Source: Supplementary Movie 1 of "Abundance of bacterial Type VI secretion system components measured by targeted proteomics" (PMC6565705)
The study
The authors use targeted mass spectrometry to count copies per cell of the parts of the Type VI secretion system (T6SS), a contractile machine bacteria use to inject proteins into other cells, and compare protein levels with T6SS assembly filmed in live cells.

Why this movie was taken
It is the live-imaging side of a growth time course. Vibrio cholerae carrying TssB-msfGFP (otherwise the parental strain) were grown in LB at 37 °C, sampled at different culture densities, concentrated and imaged on a thin pad. TssB is a subunit of the T6SS sheath, which is built from soluble subunits, so green reports where sheath protein is; only the GFP channel is shown. Six panels are six separate samples, labelled by optical density (OD600): top row 0.63, 1.34, 2.18; bottom row 3.21, 4.04, 5.10, left to right. Frames are 10 s apart for 5 min; the printed clock is min:s. Scale bar 5 µm.

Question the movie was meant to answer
How does T6SS sheath assembly in the cells compare between cultures at different growth phases?

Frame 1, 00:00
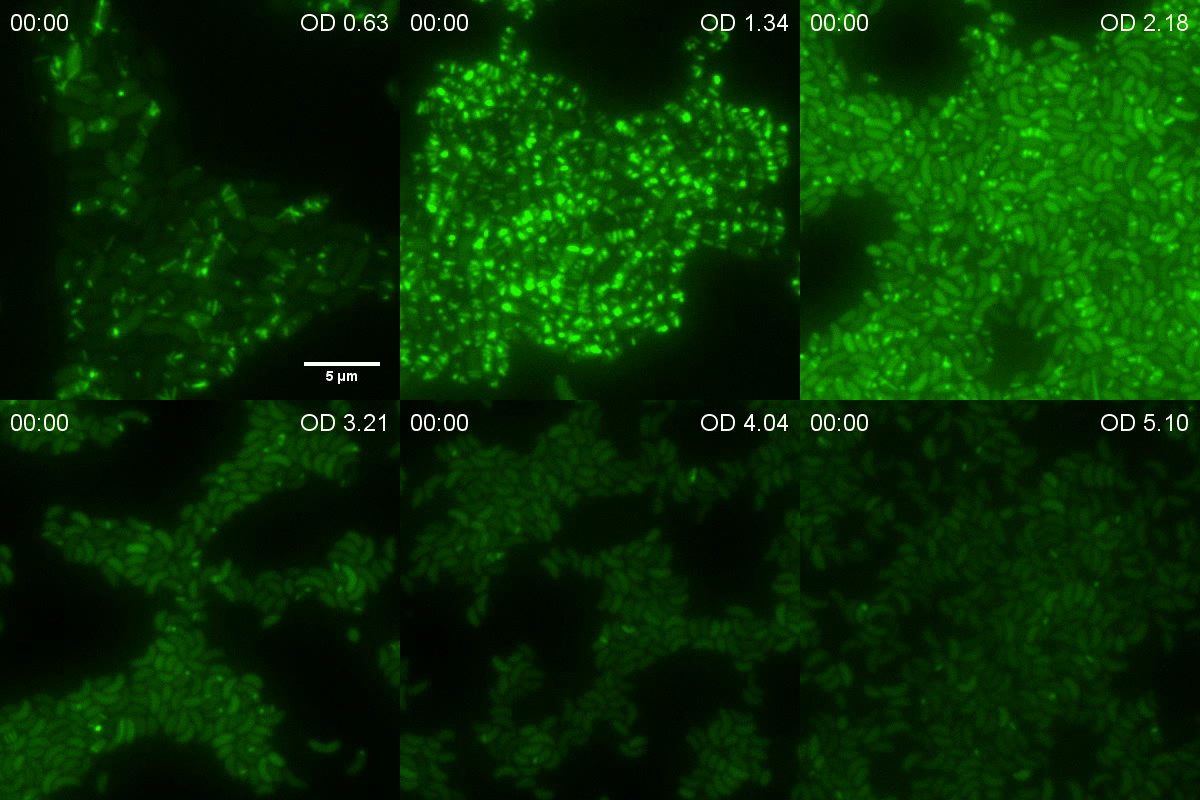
The T6SS in *Vibrio cholerae* is a contractile injector. From other work, a membrane complex anchors a baseplate, from which TssB and TssC polymerise into a long sheath around an Hcp tube with a sharpened tip. Contraction drives tube and tip out of the cell, then the ATPase ClpV dismantles the spent sheath and returns subunits to the cytoplasm. TssB-msfGFP therefore reports two pools: diffuse signal is soluble subunit, while foci and streaks are concentrated sheath. The movie asks how growth phase changes this balance and its turnover.

At OD 0.63, the relatively large cells hold much of their TssB in streaks and foci over a faint cytoplasm. At OD 1.34, assembly looks most extensive, with bright foci and bands, often several per cell. At OD 2.18, the cells still contain abundant TssB, but it is mostly diffuse, with smaller foci in only some cells; sheath subunit supply alone probably does not limit assembly there. From OD 3.21 to 5.10, the smaller cells show a fading soluble pool and only scattered foci, suggesting less TssB per cell, if display scaling is shared.

One frame cannot reliably separate extended from contracted sheaths, or active turnover from static aggregates; the coming frames can test this.

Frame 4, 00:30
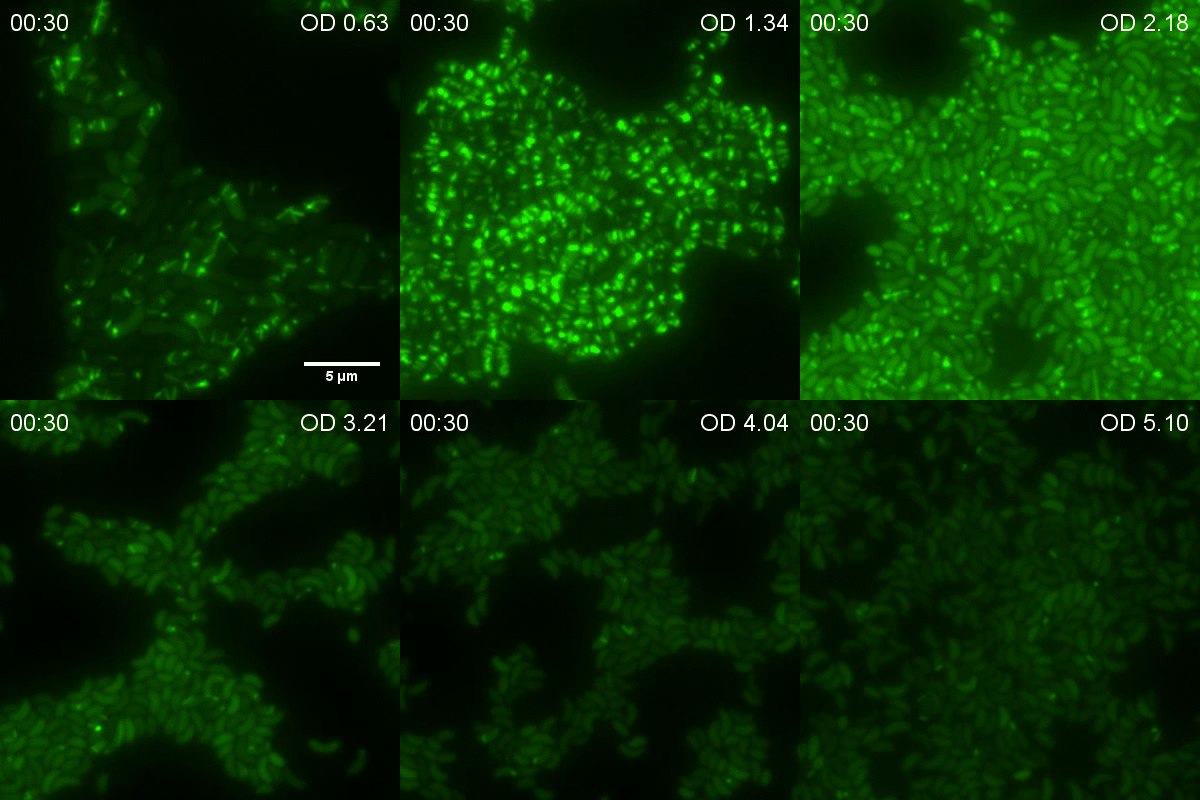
In the two early cultures, the cells are redistributing TssB within seconds while barely moving themselves, so much of the bright signal is probably sheath turning over rather than inert aggregate. At OD 0.63, some streaks and foci fade or change shape while others brighten, including in the central group of cells. At OD 1.34, many cells exchange or reshape foci and bands, yet the population stays densely filled with assemblies, as expected if unsynchronised assembly and disassembly roughly balance. From other work, a *V. cholerae* sheath extends over tens of seconds, contracts in milliseconds and is then dismantled over tens of seconds, so 10 s sampling can miss the firing step itself.

At OD 2.18, the diffuse pool is largely unchanged and many foci persist, but a few change; a short streak brightens beside the cell-free gap. Assembly there seems reduced, not abolished. At OD 3.21 and above, change is sparse: one bright OD 3.21 focus persists throughout, and could be a stalled sheath or an aggregate.

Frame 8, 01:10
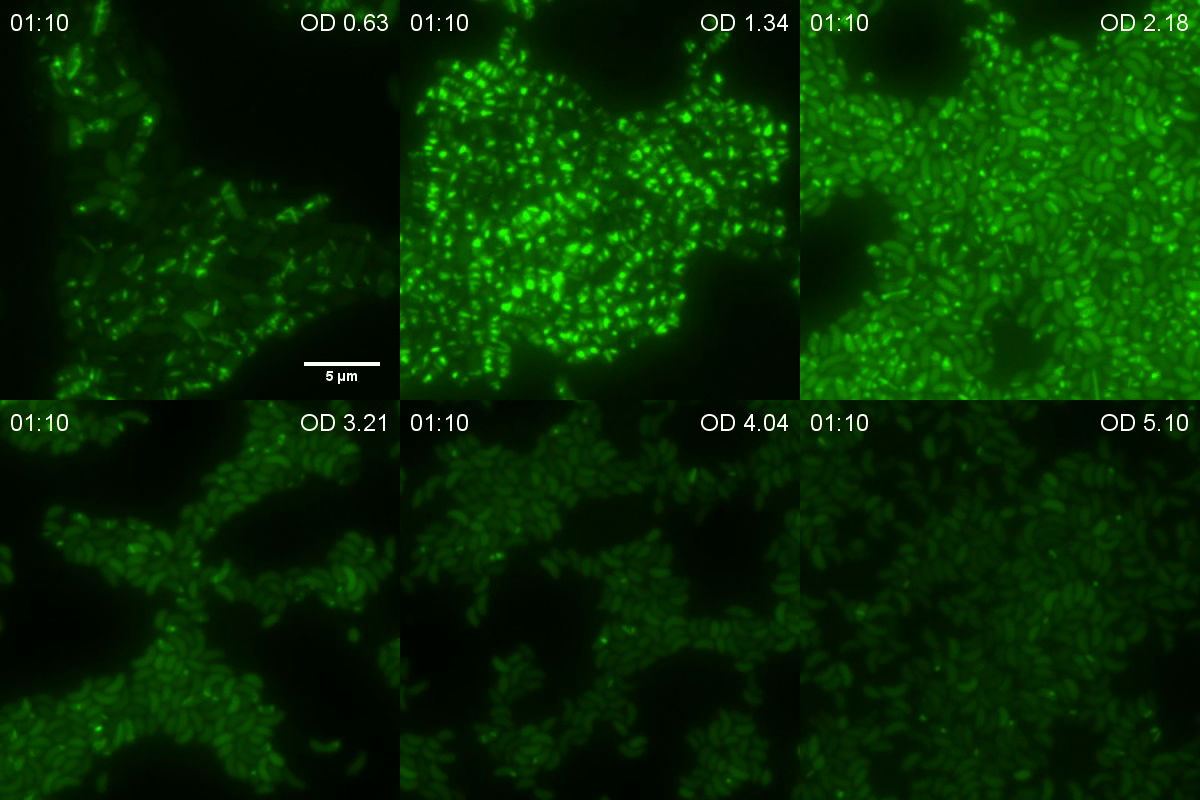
The cells are still cycling TssB between soluble subunit and sheath, and one OD 0.63 cell shows the growth step directly. At the left of that group a thin streak lengthens steadily from about 0.9 to 1.6 µm over these 40 s, roughly 18 nm/s, close to the 23 nm/s reported for *V. cholerae* sheath polymerisation (PMC6745524). It is therefore an extending sheath. At OD 1.34, individual bands shorten, fade or appear across the packed cells, while some of the brightest foci last the whole interval. Total assembly stays high, so formation and loss still roughly balance.

At OD 2.18, the streak beside the cell-free gap has reached about 2.3 µm within its first tens of seconds and then held that length, so the ample soluble pool can still build a full sheath.

The bright OD 3.21 focus loses only about 15% of its contrast, far slower than the usual dismantling of a spent sheath, so a stalled sheath or aggregate remains possible. At OD 4.04, one focus at the edge of the central cell cluster roughly doubles in contrast and a new one forms in a cell below it. OD 5.10 cells gain a few foci, one at a cell end: assembly there is rare but not shut off.

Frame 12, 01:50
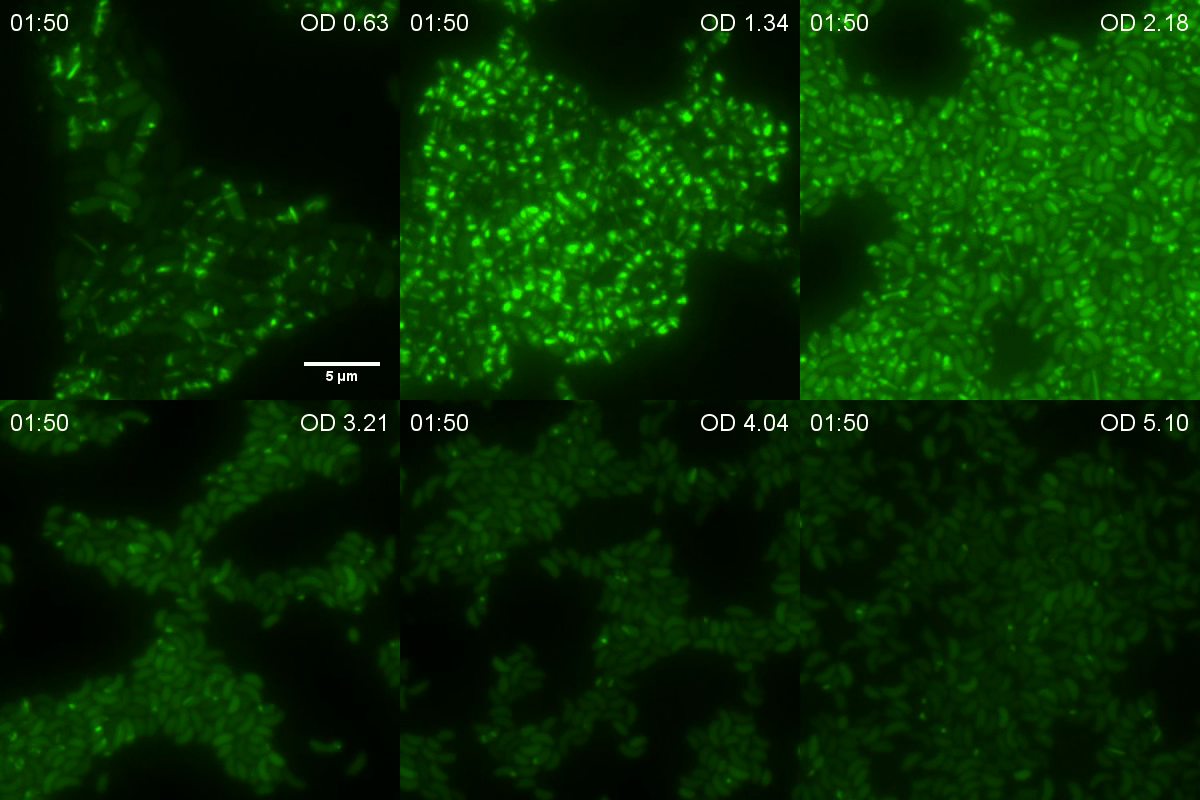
The cells keep breaking sheaths down and rebuilding them, and a late culture now shows a sheath growing. At OD 5.10, a spot at one end of a peripheral cell extends along that cell into a thin streak of about 1.2 µm, as expected of subunits adding to a sheath anchored at one end. It grows at roughly 10 nm/s, so sparse TssB may slow polymerisation, though this is one cell.

At OD 0.63, the thin streak at the left of the group reaches 2 µm and then stops growing, probably a fully extended sheath spanning its cell, and a second thin streak starts below it. Elsewhere several streaks give way to compact spots, as expected of contraction. At OD 1.34, fine bands exchange within cells while the brightest patches, including a row of neighbouring cells with side-by-side bands, last the whole 40 s.

At OD 2.18, the long streak beside the cell-free gap stays at 2.3 µm without shortening, so this sheath is waiting to fire or cannot. Distinct foci rise by almost a third against the large soluble pool, so more sheaths are probably starting, though a small focus change could add to the count.

At OD 4.04, a few weak foci fade while a second focus joins the one below the central cluster, and the cluster's edge focus stays bright.

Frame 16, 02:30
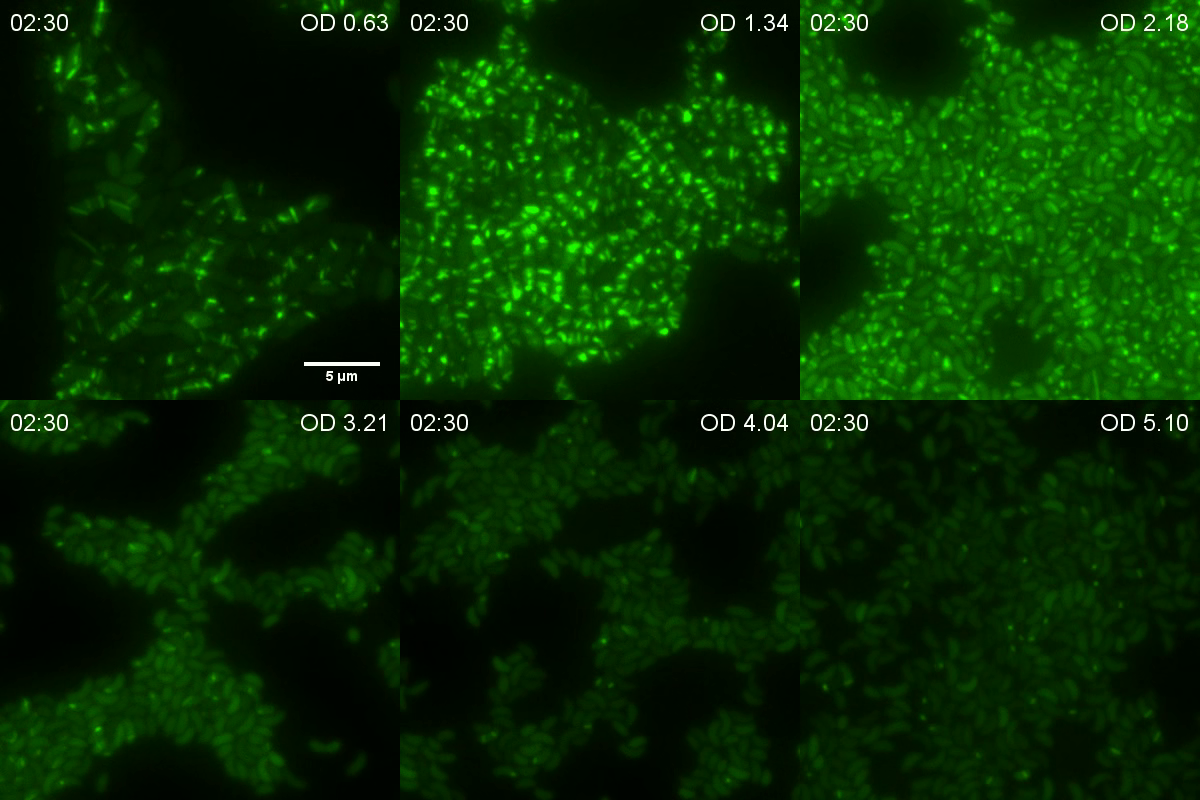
The cells now show a sheath contracting in a TssB-poor late culture. In the peripheral OD 5.10 cell, the thin sheath extends to about 1.3 µm by 2:00, then between 2:10 and 2:20 shortens by about a third while its peak contrast rises some 70%, as expected when an extended sheath contracts and packs the same subunits into less length. From other work, contraction takes under 5 ms and roughly halves the sheath (PMC4632598), so the frames bracket the event rather than resolve it. At OD 4.04, one of the paired foci below the central cluster also shortens and brightens by 2:30, probably another contraction.

At OD 1.34, the row of neighbouring cells with bright side-by-side bands loses most of them over about 40 s, leaving a few compact spots, while other bands form nearby. That fading fits contracted sheaths being dismantled, probably by ClpV, with replacements keeping total assembly high.

At OD 0.63, the second thin streak at the left of the group grows from about 0.9 to 1.5 µm, while the first holds 2 µm. At OD 2.18, the streak by the cell-free gap is unchanged and foci become slightly more numerous. At OD 4.04, the edge focus of the central cluster flares and then dims again but does not disappear.

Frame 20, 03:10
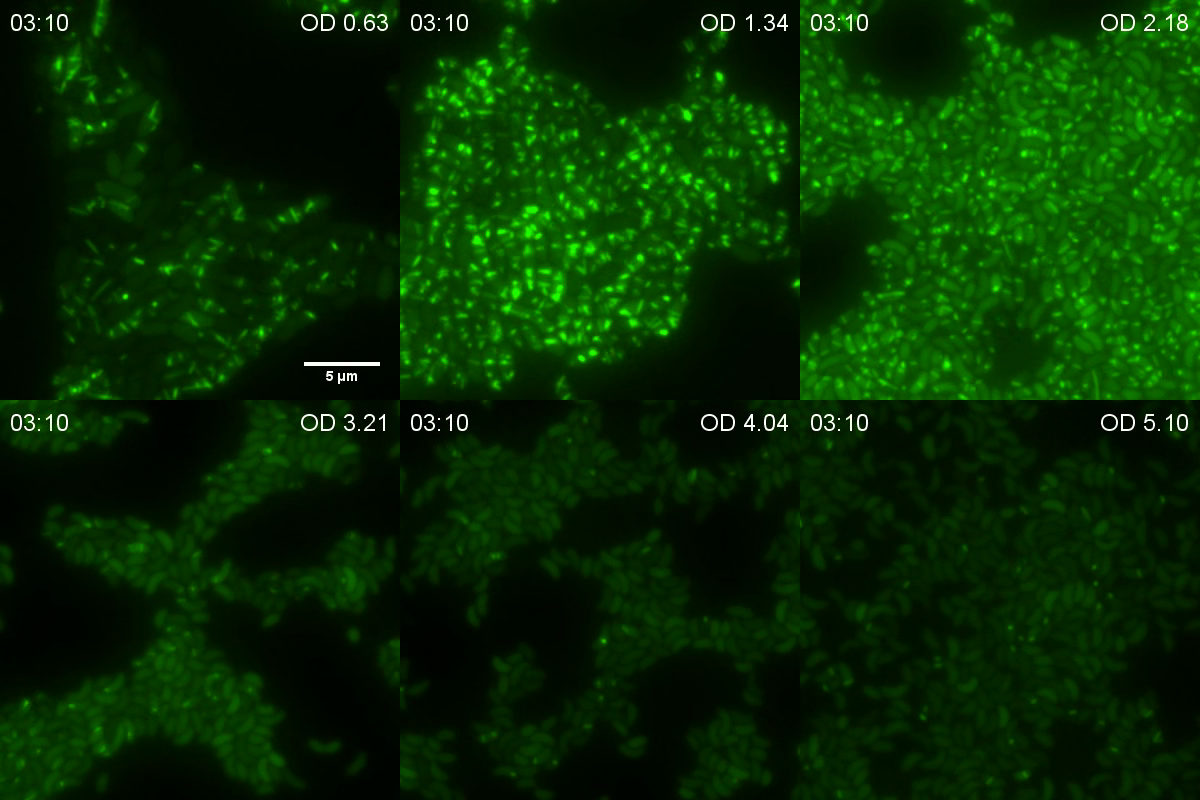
A sheath at OD 0.63 fires in this interval. The first thin streak at the left of the group held 2 µm for about 90 s; between 2:50 and 3:00 it shortens to 1.3 µm and its peak contrast doubles. Contraction explains both changes, because the same subunits pack into a shorter, wider sheath; the step itself falls between frames. A fully extended sheath can therefore wait more than a minute before firing. The second streak keeps growing beside it, to 1.7 µm, while cells in the middle of the group lose some bright foci.

At OD 1.34, the diagonal row of bands near the cleft between the two lobes of cells thins out, as does a row along the lower edge, while other bands brighten. A lower central group of side-by-side bands stays bright throughout, whether as slowly dismantled sheaths, unfired sheaths or successive assemblies overlapping.

At OD 2.18, the long streak beside the cell-free gap persists at unchanged length, so this sheath waits far longer than the one that fired. Foci elsewhere hold their raised number.

At OD 5.10, the shortened sheath in the peripheral cell fades, as expected if ClpV is dismantling it, so late cells can complete extension, contraction and disassembly. At OD 4.04, the edge focus of the central cluster brightens again.

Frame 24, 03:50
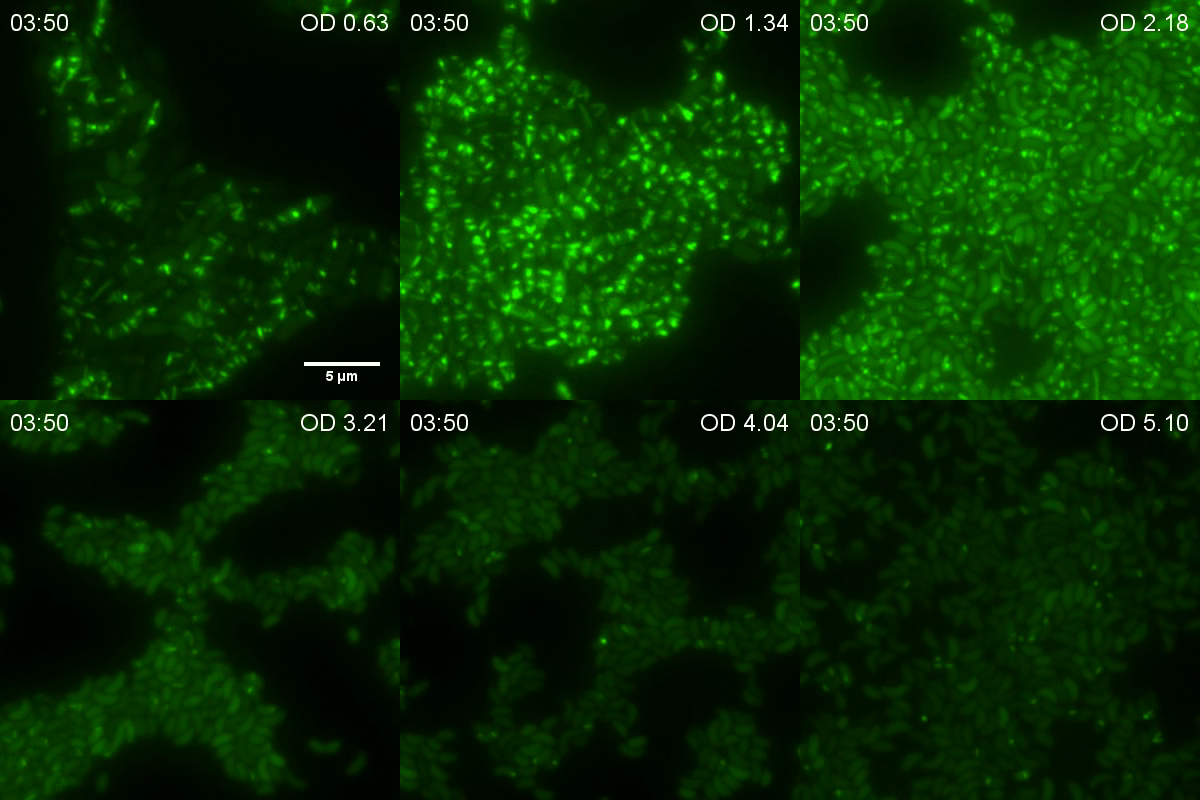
The cells are dismantling fired sheaths while others stay extended. At OD 0.63, the sheath that contracted at the left of the group loses contrast and blurs into a wider patch over these 40 s, as expected when ClpV takes a contracted sheath apart. Its neighbour remains a thin streak of about 1.8 µm, and the number of assemblies across the group does not fall, so loss is still matched by new assembly.

At OD 1.34, an isolated cell just outside the lower edge gives a clear view of one cycle. Its thin, branching streaks are replaced at 3:30 to 3:40 by one short, intense rod, which by 3:50 has spread into a diffuse patch through the cell. Contraction followed by dismantling fits this sequence better than sheath growth, although cell tilting could contribute. The lower central group keeps its bright bands.

At OD 2.18, a few small foci beside the cell-free gap fade, but the long streak there does not change.

At OD 5.10, a focus already present in a peripheral cell sharpens and doubles its peak contrast between 3:30 and 3:50, probably a contraction, though movement of the cell could look similar. The edge focus at OD 4.04 stays bright throughout, so it is turning over slowly, if at all.

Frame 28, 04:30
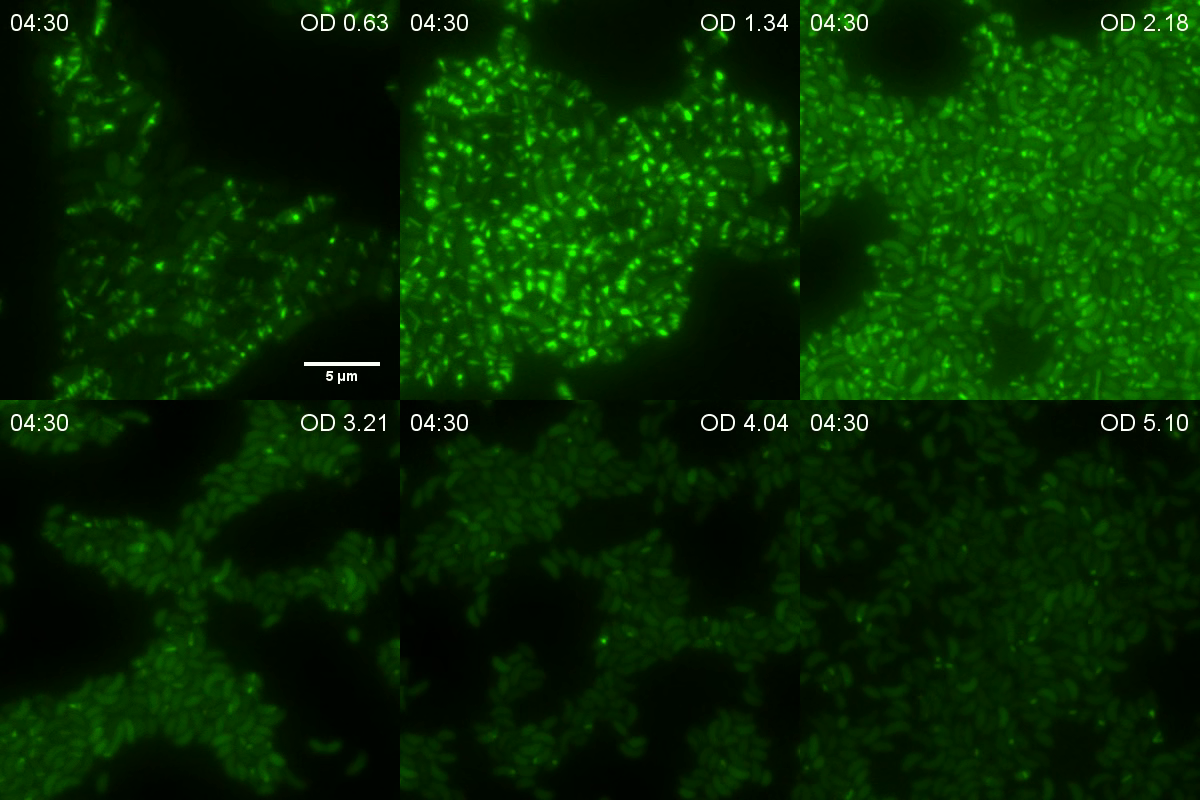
A second extended sheath fires at OD 0.63. The remaining thin streak at the left of the group had stayed near 1.8 µm for about a minute; between 4:10 and 4:20 it shortens to about 1.0 µm and its peak contrast more than doubles, the signature expected of contraction to roughly half length. The neighbouring sheath that contracted earlier is now almost gone, about 90 s after firing, so dismantling is slower than the firing step by several orders of magnitude. A compact spot also brightens along the upper edge of the group.

The bright focus in the peripheral OD 5.10 cell dims over these 40 s, as expected of a contracted sheath being dismantled, probably by ClpV; a cell drifting out of focus could look similar. A few foci gain contrast in one arm of the OD 3.21 cells, while the edge focus at OD 4.04 stays bright, so it remains a candidate for a stalled sheath or aggregate.

At OD 1.34, bands brighten on the left side of the mass, while the lower central group persists. At OD 2.18, the soluble pool and small foci change little, and the long streak beside the cell-free gap is still unfired.

